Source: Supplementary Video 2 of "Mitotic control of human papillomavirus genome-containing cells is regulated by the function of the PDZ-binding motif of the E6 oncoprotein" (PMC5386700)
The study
The authors put whole HPV18 genomes, wild type or E6ΔPDZ (E6 lacking its last four amino acids, the PDZ-binding motif), into primary human foreskin keratinocytes from three donors, and study how the cells divide.

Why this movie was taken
To follow E6ΔPDZ cells that have many nuclei. Donor #3 E6ΔPDZ cells grow as a colony on γ-irradiated J2-3T3 mouse fibroblast feeder cells. The cell of interest, at the colony centre, has more than 15 nuclei according to the paper. Phase contrast (Cell-IQ, 10x), single panel, no fluorescent marker. Images were taken about every 7 min; the printed clock runs from 0 h to 16 h 33 min. No scale is given.

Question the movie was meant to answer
What does a keratinocyte with many nuclei do over about 16 h, and does its behaviour or shape change?

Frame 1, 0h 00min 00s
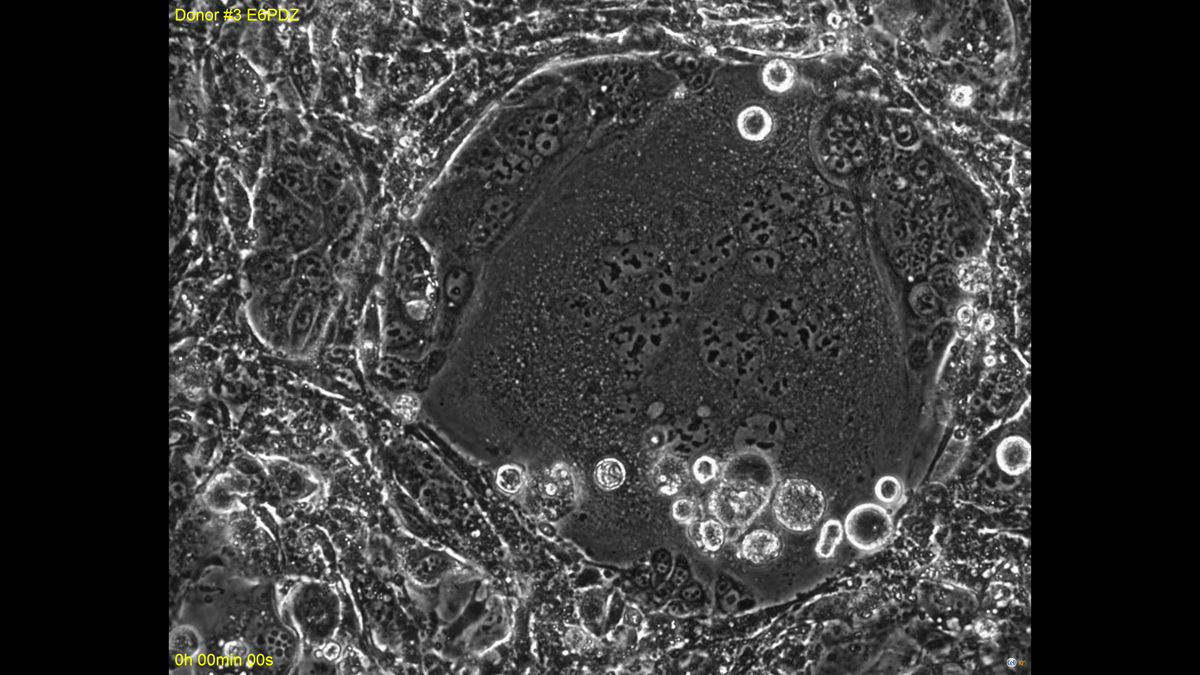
The system is a small colony of human keratinocytes carrying HPV18 genomes, walled in by γ-irradiated mouse fibroblasts that can no longer divide but still supply growth factors and matrix. A keratinocyte normally copies its DNA once, separates it in mitosis and splits in two. HPV18 E6 is known to promote p53 degradation, weakening a brake on cells with abnormal chromosome content. In earlier tests the same deletion left p53 degradation intact but abolished degradation of PDZ proteins such as DLG1, which organise polarity and junctions; even wild-type HPV18 E6 acts only weakly on Scribble [PMC3754118].

The central cell already has many nuclei in one continuous, very widely spread cytoplasm. Failed cytokinesis, mitotic slippage or fusion could have produced this state, and a single frame cannot tell which. Its nuclei appear to be in interphase: they cluster centrally, and many hold several dark, irregular nucleoli, which disassemble in mitosis. Small round bodies among them may be micronuclei. Granules, probably vesicles and other organelles, fill the cytoplasm around the nuclei and thin out toward a smoother margin. Smaller keratinocytes press along its flanks. The refractile spheres near its lower edge are probably rounded or dying cells, though some could be vacuoles. The movie now tests whether this cell divides, dies or simply persists.

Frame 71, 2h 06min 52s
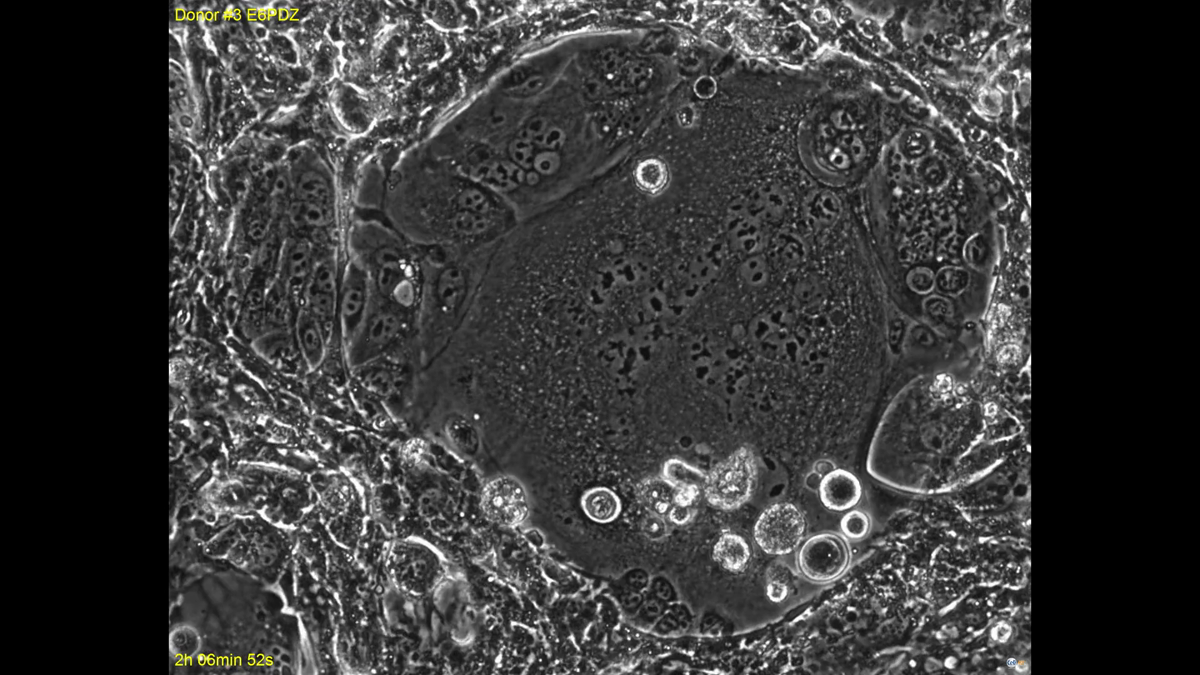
The giant cell stays in interphase while its surroundings rearrange. Over two hours its central nuclei keep their dark nucleoli and nearly the same arrangement, with no sign of mitotic rounding or cleavage. Such stability suggests that its cytoskeleton still holds this large shared cytoplasm spread and its nuclei centred.

The neighbours are more active. At the upper left, keratinocytes broaden into a smooth sheet with a sharper border against the giant cell. On the lower right flank, a cell advances a smooth, curved front, obvious from about 1 h 24 min and larger by 2 h. This is probably actin-driven lamellipodial spreading; the cell could be a keratinocyte or a feeder fibroblast, since irradiation blocks division but not movement.

One refractile sphere moves from outside the giant cell onto its lower right margin, and another shifts across its top. These at least are loosely attached rounded cells or debris, not vacuoles; small blebs beside the first fit a dying cell.

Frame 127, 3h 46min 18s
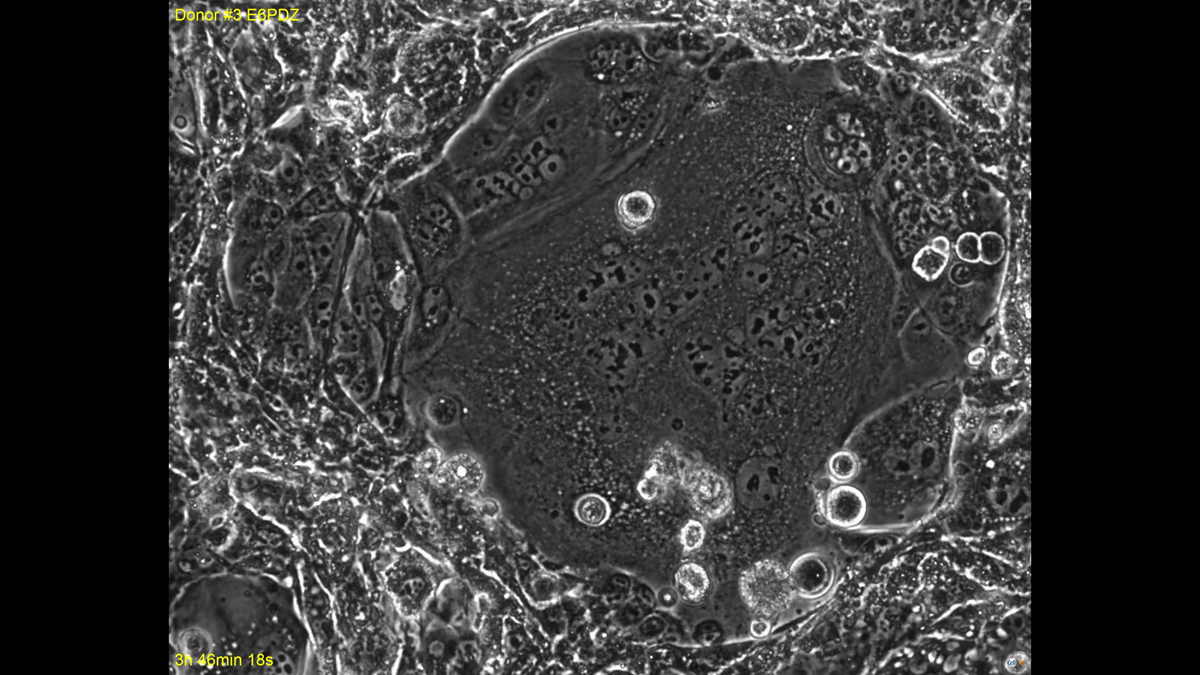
The giant cell remains a stable interphase cell, while the cells around it keep migrating. Its clustered nuclei keep their nucleoli and nearly the same layout. One more nucleus, with two dark nucleoli, becomes clear near its lower edge; it probably belongs to the giant cell but was hard to resolve beside the overlying spheres, so it is no evidence of division.

The lower right neighbour moves as a whole: its front creeps further along the giant cell, its nucleus follows, and its far side draws in from the feeders to a sharp edge. Actin-driven protrusion with myosin-driven rear contraction would explain this, and its broad, smooth shape now favours a keratinocyte. On the left, keratinocytes push a smooth margin into the feeders while others narrow and converge, suggesting tension on shared junctions.

In the right flank, round bodies turn refractile and some pair up. They are smaller than the nearby nuclei, so dying fragments or vacuoles seem likelier than mitosis.

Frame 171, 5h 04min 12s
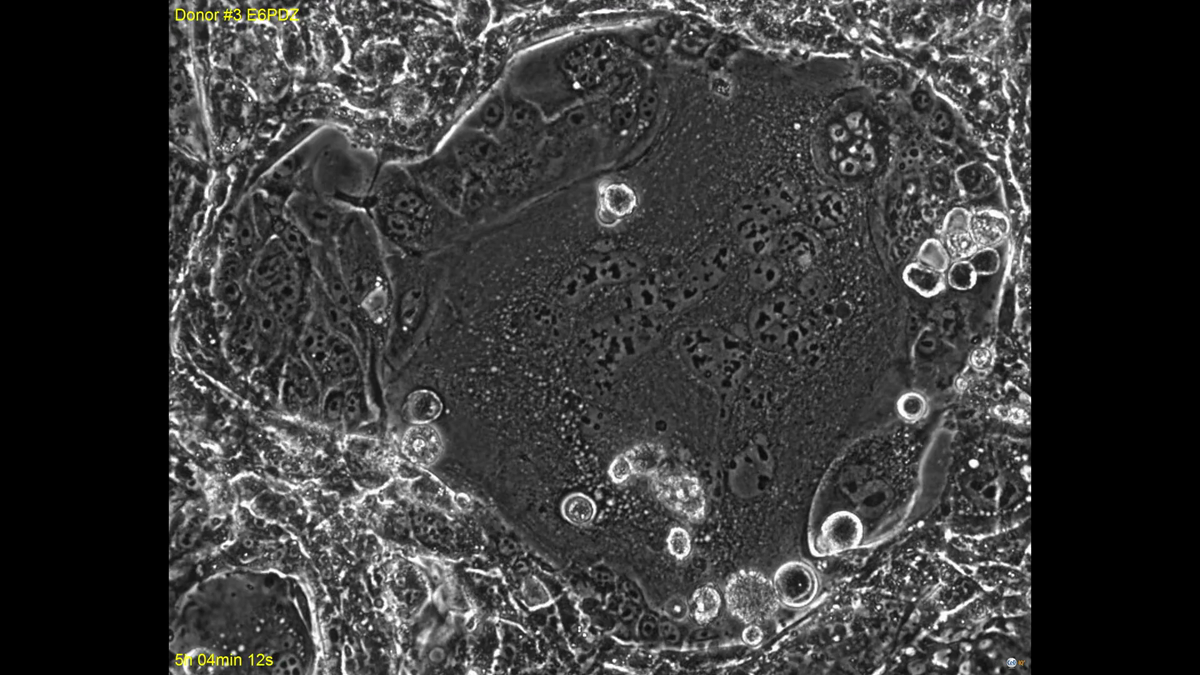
The giant cell neither enters mitosis nor dies: its nuclei keep dark nucleoli and nearly the same grouping, so its shared cytoplasm is still holding them together in interphase.

The lower right neighbour keeps translocating and becomes a teardrop. Its nucleus shifts toward the giant cell, its tip passes beneath the large sphere, and its feeder-facing side draws in while a smooth band forms along it. This band may be a folded or ruffled lamella left as the rear contracts. The sphere now sits inside the cell's outline, so it probably rests on top, although engulfment cannot be excluded.

At the upper left, keratinocytes spread a smooth lamella over former feeder territory from about 4 h 15 min. The pinched cells behind it broaden, suggesting that the earlier tension has partly relaxed.

In the right flank, refractile bodies multiply and swell into a tightly packed cluster. Swelling vacuoles or blebs of dying cells fit better than mitosis, since no chromosome plates appear.

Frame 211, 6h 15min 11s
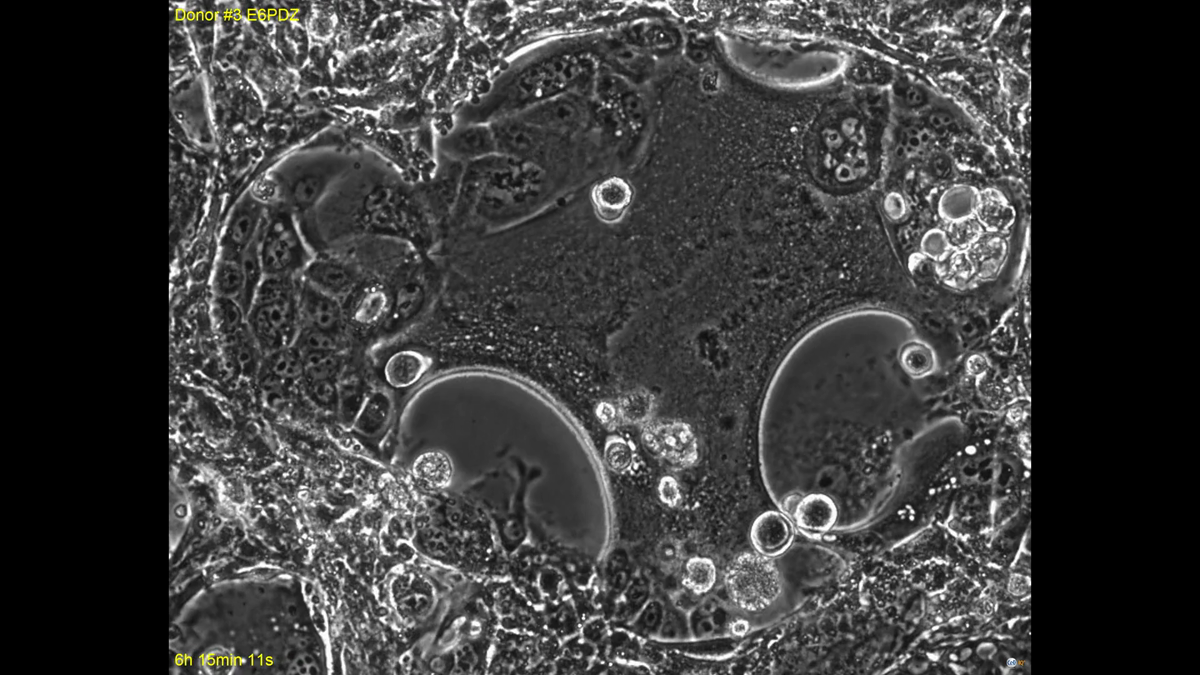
The giant cell is probably entering mitosis, ending its six-hour interphase. Its nuclei dissolve in a rapid sequence: the lower nucleus still holds dark nucleoli at 5 h 47 min and has almost vanished by 5 h 54 min; the lower members of the central group fade at 6 h 01 min while the upper ones remain, and by 6 h 08 min none can be made out. A dark, irregular clump, perhaps condensed chromosomes, then lies near the centre. The lower nucleus joining in supports its belonging to this cell. In other multinucleate cells, active cyclin B–CDK1 spreads through the shared cytoplasm, so many nuclei enter mitosis nearly together; a spread of about 15 minutes across so wide a cell fits that.

From about 5 h 53 min the cell also peels off its substrate. Its margin recoils inward in smooth arcs at the lower left, lower right and, by the end, the top, with attached stretches remaining between them. This fits mitotic adhesion loss, which in other cells CDK1–cyclin B1 can drive by triggering kindlin degradation [PMC9106588], plus actomyosin tension: a partial rounding. Recoil at several sites within minutes argues against neighbours simply advancing. Cell death could also cause retraction, but no general blebbing is visible. A spindle or chromosome separation cannot yet be seen.

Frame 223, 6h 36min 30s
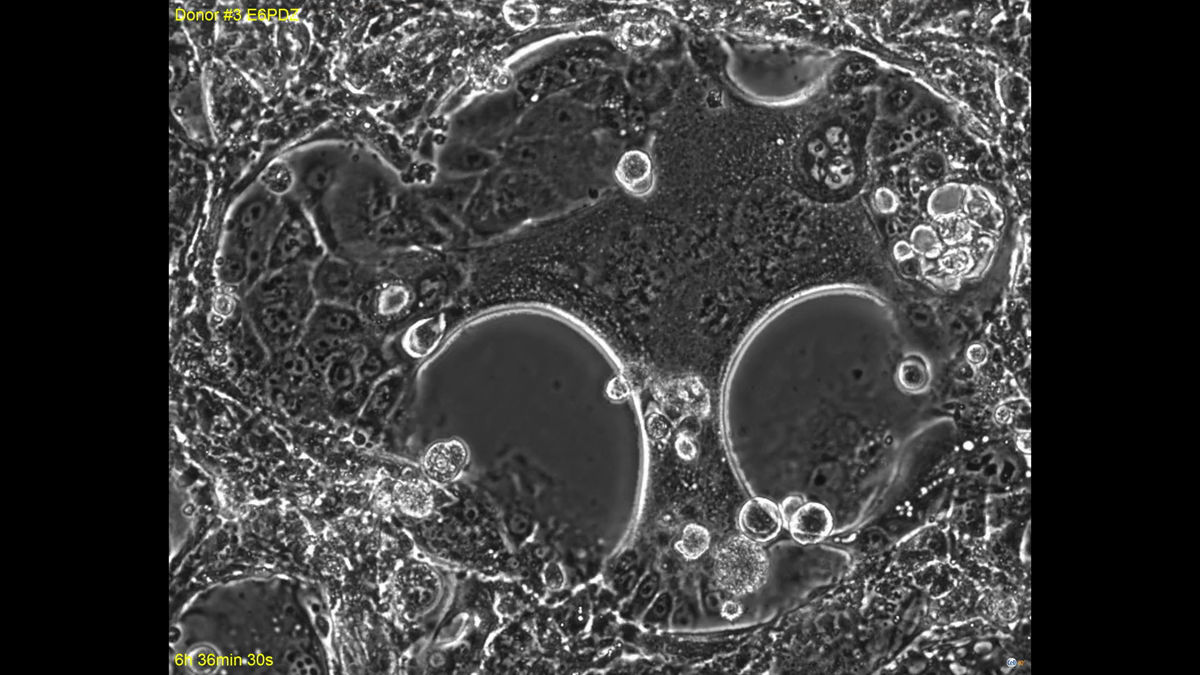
The giant cell goes deeper into what is probably a single, cell-wide mitosis. At 6 h 15 min one dark clump stood out. By 6 h 29 min dark, irregular specks appear in several separate patches across the central field where the nuclei had clustered, and no nuclear outlines return. This fits condensed chromosomes after envelope breakdown, as in prometaphase, still grouped roughly by region rather than fully mixed. The surrounding feeders stay equally sharp, so a focus change does not explain it. No metaphase plates can be made out.

Its retraction continues fairly steadily. The two lower bays enlarge, the left one about doubling in area, and squeeze the cytoplasm between them into a narrowing bridge to the lower cells, while the top bay deepens slightly. The smooth, concave margins suggest cortical actomyosin tension pulling between surviving attachments. The bridge and the taut upper-left border with the keratinocytes show where the cell remains anchored, so it cannot round up freely.

At the left bay, the margin slides past a small sphere, which ends up straddling it; this fits loosely attached debris. Without widespread blebbing or fragmentation, mitosis still fits better than death.

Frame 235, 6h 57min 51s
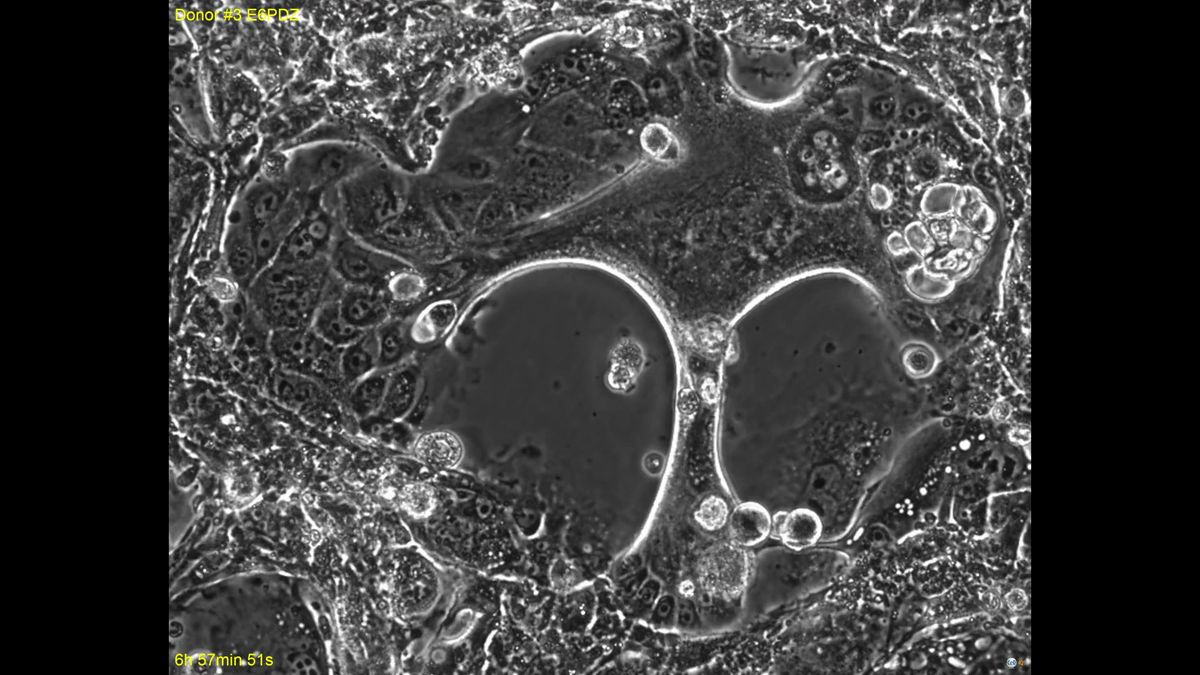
The giant cell remains in what is probably a prolonged prometaphase, while contraction draws its cytoplasm upward and thins its lower attachment. The bridge to the lower cells narrows to roughly half its width, mainly because the left margin sweeps across; the right margin barely moves at the waist, though its bay extends upward. The bridge does not break. Its place between two retracting bays suggests cytoplasm stretched over a surviving anchor, not a cytokinetic furrow.

Dark specks, probably chromosomes, persist centrally but look blurred and harder to separate. The thickening cell may have lifted them out of focus, so this is not evidence of anaphase. No plates, separating groups or re-formed nuclei are visible.

Tension probably reaches the neighbours through junctions: the upper-left keratinocytes lengthen along their shared border, and their feeder-facing margin pulls in to smooth concave arcs. Around the lower left margin, the retreating cytoplasm leaves a clump of small spheres behind, supporting loosely attached debris rather than vacuoles.

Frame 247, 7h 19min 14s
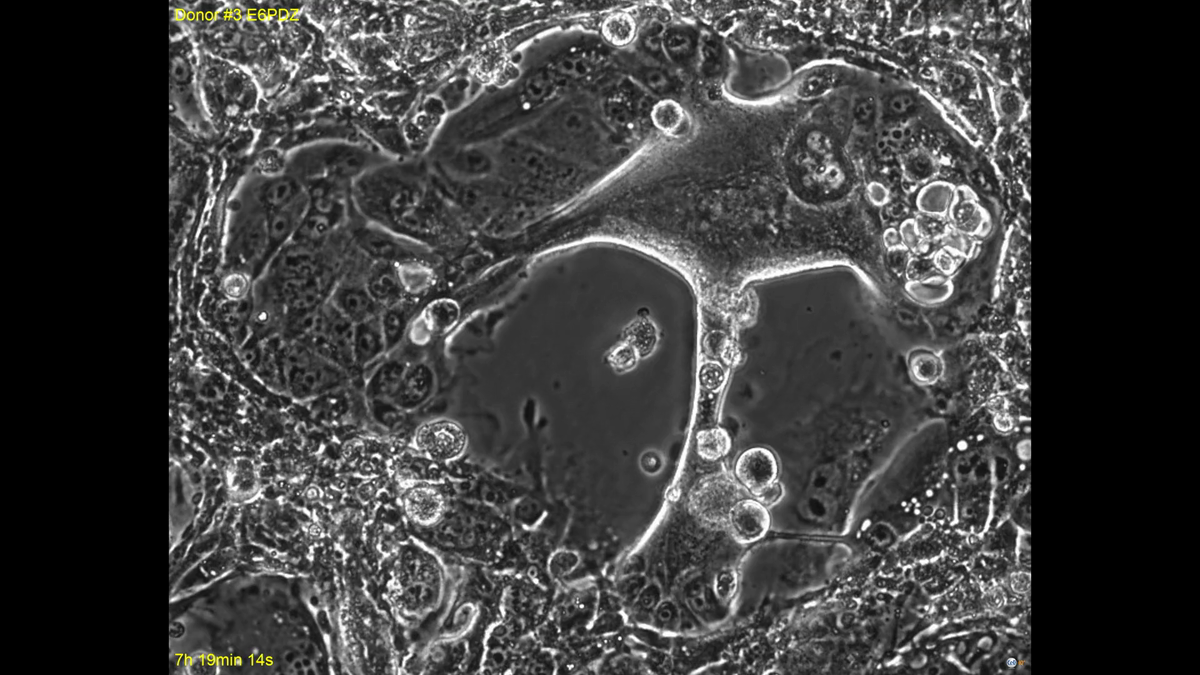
The giant cell keeps contracting in its probable prometaphase, and its shape now shows tension concentrating on a few anchors. The bridge thins again to roughly two-thirds of its width, and its left margin straightens. Both bays now meet it at sharp corners, as if a stretched cable hangs from the cell body. It remains unbroken, and still looks more like a tether than a furrow.

A granular body and several small spheres shift along the bridge's base toward the giant cell while the nuclei below stay put; they are probably loosely attached dying cells or debris rather than tracers of flowing cytoplasm. A thin process of the lower right neighbour now runs straight, probably under tension too.

The border with the upper-left keratinocytes straightens and brightens, consistent with a thicker, tenser edge that remains attached. The cell's centre also brightens markedly and its texture coarsens as it thickens, so the chromosome-like specks can no longer be told from granules. No plates, separating groups or re-formed nuclei are visible, so anaphase is still not shown.

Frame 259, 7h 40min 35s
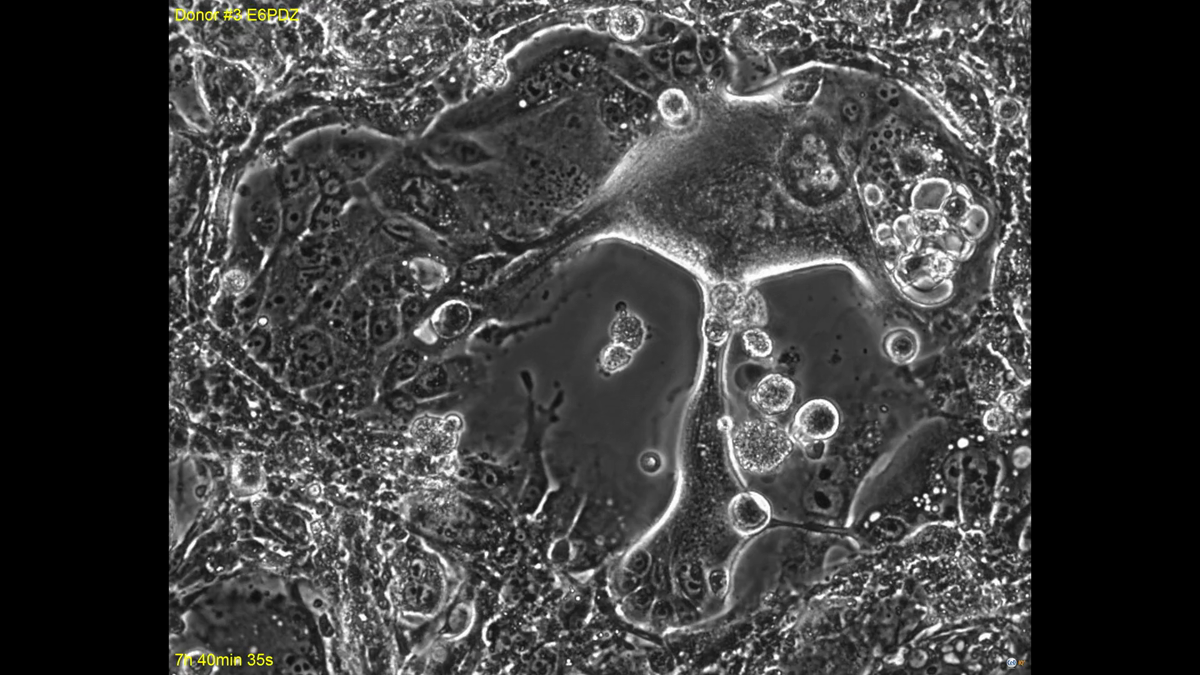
The giant cell stays in probable prometaphase, but its retraction slows at the lower bays and now works mainly on its left arm. The arm shortens along the upper-left keratinocytes, which widen into the space it leaves, and its far edge bordering the left bay collapses into dark, ragged strands. This probably reflects anchors giving way under continued cortical tension.

The tether stays intact. Between 7 h 19 min and 7 h 26 min the granular body and several spheres shift off it into the right bay, then barely move. Such slippage points to loosely attached dying cells or debris.

By 7 h 40 min a thin, smooth lamella spreads from the tether's left edge. Protrusion there suggests that its lower part belongs to the still-spreading interphase cells below, not to the mitotic cell.

The thick centre shows only coarse mottling, in which chromosomes cannot be picked out; no separating groups or re-formed nuclei are visible.

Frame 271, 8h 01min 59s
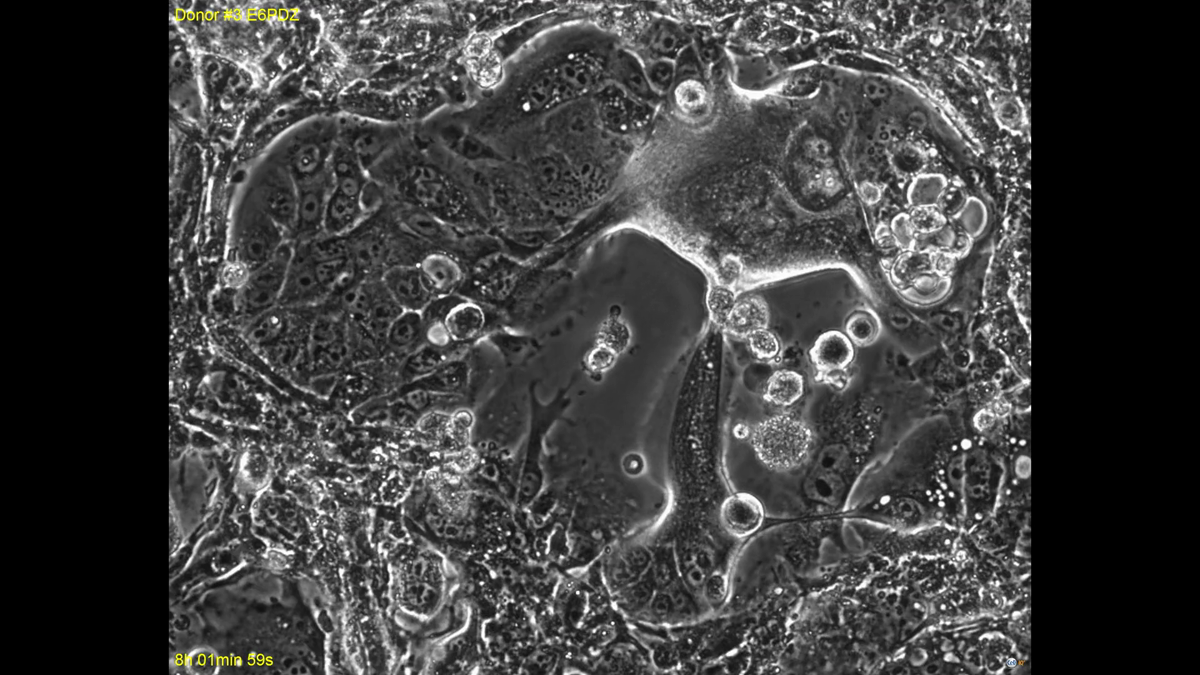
The giant cell stays in probable prometaphase, nearly two hours after its nuclei disappeared, but its contraction has almost stalled. Both lower margins hold their angular shape, suggesting that cortical tension and the remaining anchors are roughly balanced. Dark mottling persists without plates, separating groups or re-formed nuclei.

The tether changes from a taut cable into a spreading cell extension. Its left lamella widens first, then granular cytoplasm fills in behind it, while the bright, raised edges flatten. It now tapers to a point just below the giant cell, which supports its belonging to the interphase cells beneath. Spheres cover the tip, so whether it has detached is unclear.

Other neighbours also take over vacated ground: the ragged strands left of the bay broaden into a thin sheet, and the upper-left keratinocytes flatten and push further along the giant cell's left side. Freed substrate probably favours actin-driven protrusion. Two spheres in the right bay drift up toward the giant cell's margin, again showing weak attachment.

